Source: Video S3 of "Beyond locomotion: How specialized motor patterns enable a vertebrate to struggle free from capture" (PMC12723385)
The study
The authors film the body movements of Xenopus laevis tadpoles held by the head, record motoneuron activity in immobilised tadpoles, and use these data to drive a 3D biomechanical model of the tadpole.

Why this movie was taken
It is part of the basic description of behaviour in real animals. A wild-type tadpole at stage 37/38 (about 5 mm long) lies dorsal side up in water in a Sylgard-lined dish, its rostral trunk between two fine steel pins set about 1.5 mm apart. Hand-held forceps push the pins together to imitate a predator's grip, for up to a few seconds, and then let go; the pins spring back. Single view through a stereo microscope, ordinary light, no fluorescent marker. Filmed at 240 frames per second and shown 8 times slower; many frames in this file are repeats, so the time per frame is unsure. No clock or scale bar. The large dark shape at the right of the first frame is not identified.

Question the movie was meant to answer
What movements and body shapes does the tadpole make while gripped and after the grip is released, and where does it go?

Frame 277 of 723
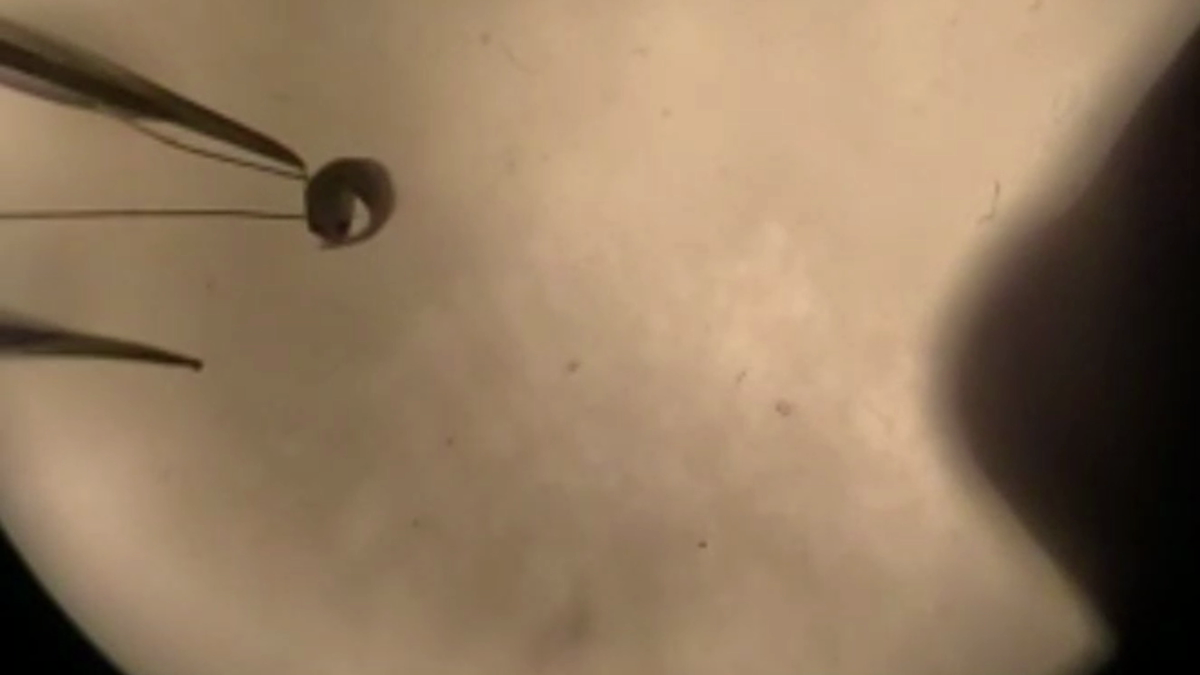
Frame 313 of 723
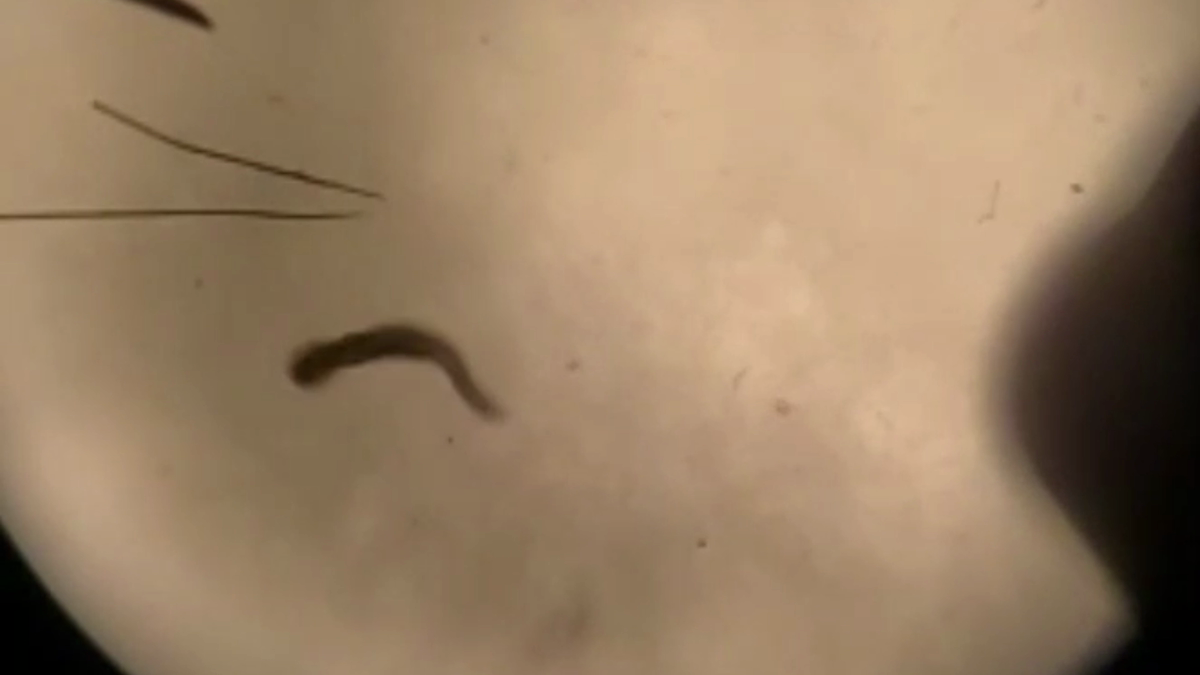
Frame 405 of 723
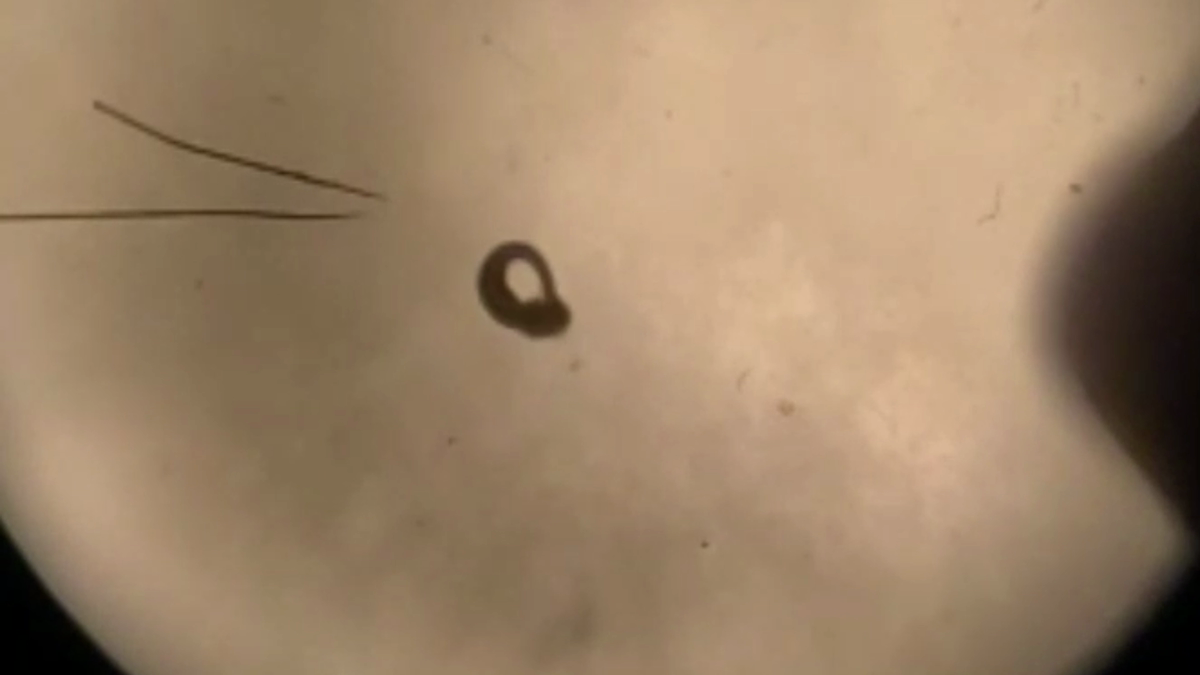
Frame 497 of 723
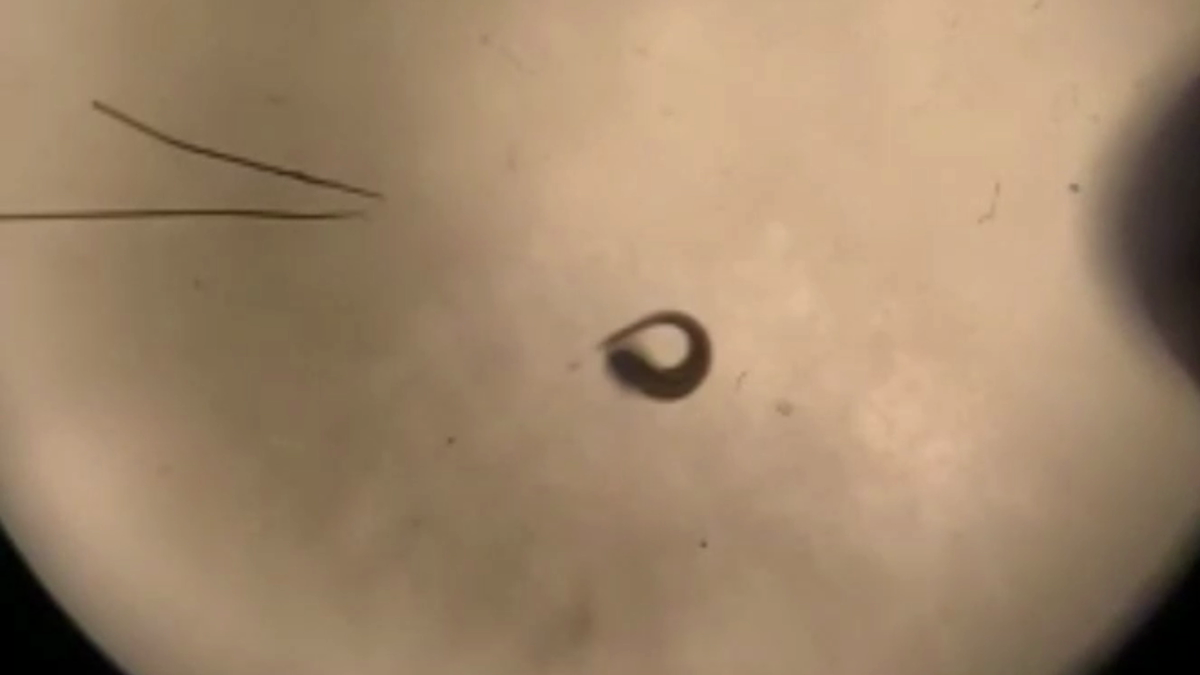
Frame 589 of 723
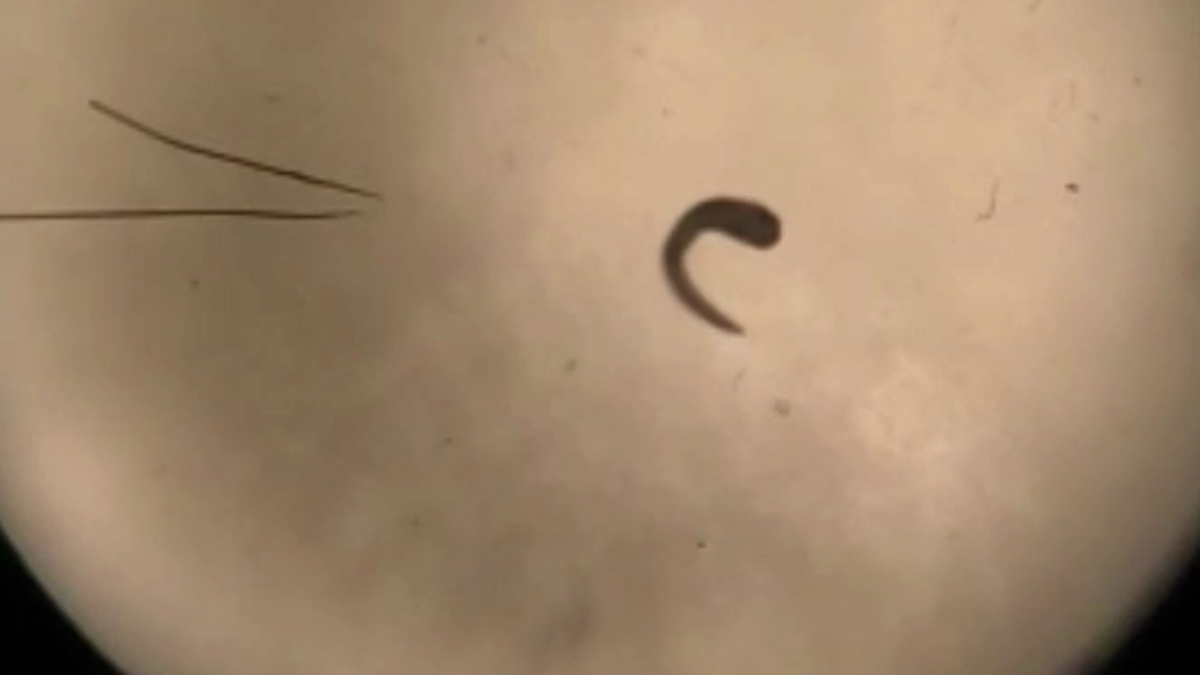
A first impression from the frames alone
Strong coiling long outlasts the grip and delays the switch to swimming. Frames: the forceps arm is clearly away by frame 269, yet the animal still forms rings, C shapes and compact folds (277, 331, 372, 405, 475, 496, 578, 599) until about frame 630. This is longer than the gripped struggling itself. Established: at this stage struggling is described as needing sustained or repeated skin input, and swimming as the self-sustaining rhythm. Inference: large-amplitude activity after capture is either a circuit after-discharge or a separate escape behaviour that reorients the animal. No external contact is visible for most of it.

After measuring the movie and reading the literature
Freed tadpole keeps coiling before swimming away
In this film of one tadpole, the animal keeps curling tightly for about 1.3 seconds after its head is let go and only then swims off; the paper already names, plots and measures this step, though its cause and purpose are untested here.

A tadpole released from a head grip might be expected to swim away at once. In this film, of one animal, it does not. One forceps arm opens at about frames 251-261, but the other arm and the pins still touch the head until about frame 287. The first reader's release time is slightly early. From frame 291 the animal is clear of both and keeps folding into rings and C shapes, to opposite sides in the successive coils I could score.

Its greatest extent swings between about 100 px when curled and mostly 190-230 px when passing straight, with 23 peaks between frames 297 and 609 and a median spacing of 14 frames. The last near-closed ring is at about frame 613. Net speed then rises from about 6 mm/s during most of the coiling to about 30 mm/s. With one frame as 1/240 s, which matches the paper's time marks, each bend lasts about 58 ms and coiling about 1.3 s after contact ends. The observation is confirmed.

It is not new. Figure 1 plots this film: my track maps onto the printed track after an 11-degree rotation, and the pins turn similarly. The figure labels 1.07-2.54 s 'transitional coiling'. The text makes it the third of four movements, gives its size and period, and reports that its duration does not follow that of struggling.

The cause is untested here. A central after-discharge has partial support: transitional bursts after stimulation stopped in 2 of 7 immobilised tadpoles. Movement is thus not required, but 5 of 7 lacked such bursts, which leaves room for feedback from the moving body. A separate reorienting behaviour is also untested; the authors suggest unpredictable movement and leave the significance open. Larger bends and different wave travel in the paper's group data argue against simple continued struggling, though bend periods are similar. The film shows order in time, so 'delays swimming' is stronger than the evidence.

The other films do not repeat it. Of two opened, one shows a release, and that tadpole leaves a damselfly larva in S-shaped swimming without free coiling. Coiling may therefore not be obligatory, but only about seven real pictures cover its free movement, and the grip differed.

One idea remains: head-tail or floor contact re-excites the skin and prolongs coiling. One view of one animal cannot test it. The fair summary is a correct observation, already named, plotted and measured in the source.

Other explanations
1. Struggling simply continues (about 10%). Against: the paper finds larger bends (4.0 against 2.4 rad) and different travel speeds. For: half-cycle periods are comparable. I did not measure wave travel.

2. Continued contact with forceps or pins. True only to about frame 287; excluded afterwards by checks.

3. Contact with the floor, or head against tail in near-closed rings, keeps skin input going (about 25% as a contributor). For: the rings close and the animal rolls. Against: bursts occur in 2 of 7 immobilised tadpoles. The single view cannot exclude it.

4. A separate behaviour that reorients the animal or confuses a predator. This concerns purpose and can hold together with any cause. Untested; the authors suggest unpredictability and say the significance remains to be determined.

5. Passive motion or water flow. Does not explain a regular 14-frame rhythm over about 320 frames; could contribute to the rightward drift.

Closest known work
PMC12723385 (source; opened): the same event in the same film, named, plotted and measured. Nothing is left as new in the observation. It credits Green and Soffe (ref. 28) with earlier description; that paper was not opened, so this is known only through the source.
PMC5494356 (opened in part): nearest other paper opened; swimming and struggling and persistent sodium currents. The passages returned do not treat post-release coiling.
PMC5669369 (opened in part): model with swimming and struggling modes; the passages returned have no coiling phase.
PMC8794055 (opened): no match for coiling or struggling.
PMC6292811 (not opened, abstract seen): slow variable build-up of excitation before swimming after touch; about delay to swimming, not coiling.

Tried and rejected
First blob tracking caught the forceps before frame 303; replaced by a tracker tied to the last position.
Shortening of the bend interval through the bout depends on the peak threshold (rho -0.11 to -0.43; p = 0.60, 0.047, 0.079), and the autocorrelation lag is 14 frames in both halves: rejected.
Swimming bend period could not be measured from body extent, which has few clear peaks after frame 610, so the switch is dated by shape, extent and speed, not by rhythm.
Rightward drift in coiling (about 5-7 mm) is not separable from chance or water flow in one animal.
The pins lie differently in Figure 1A1 and the film, which could have meant another film; a rotation accounts for it.

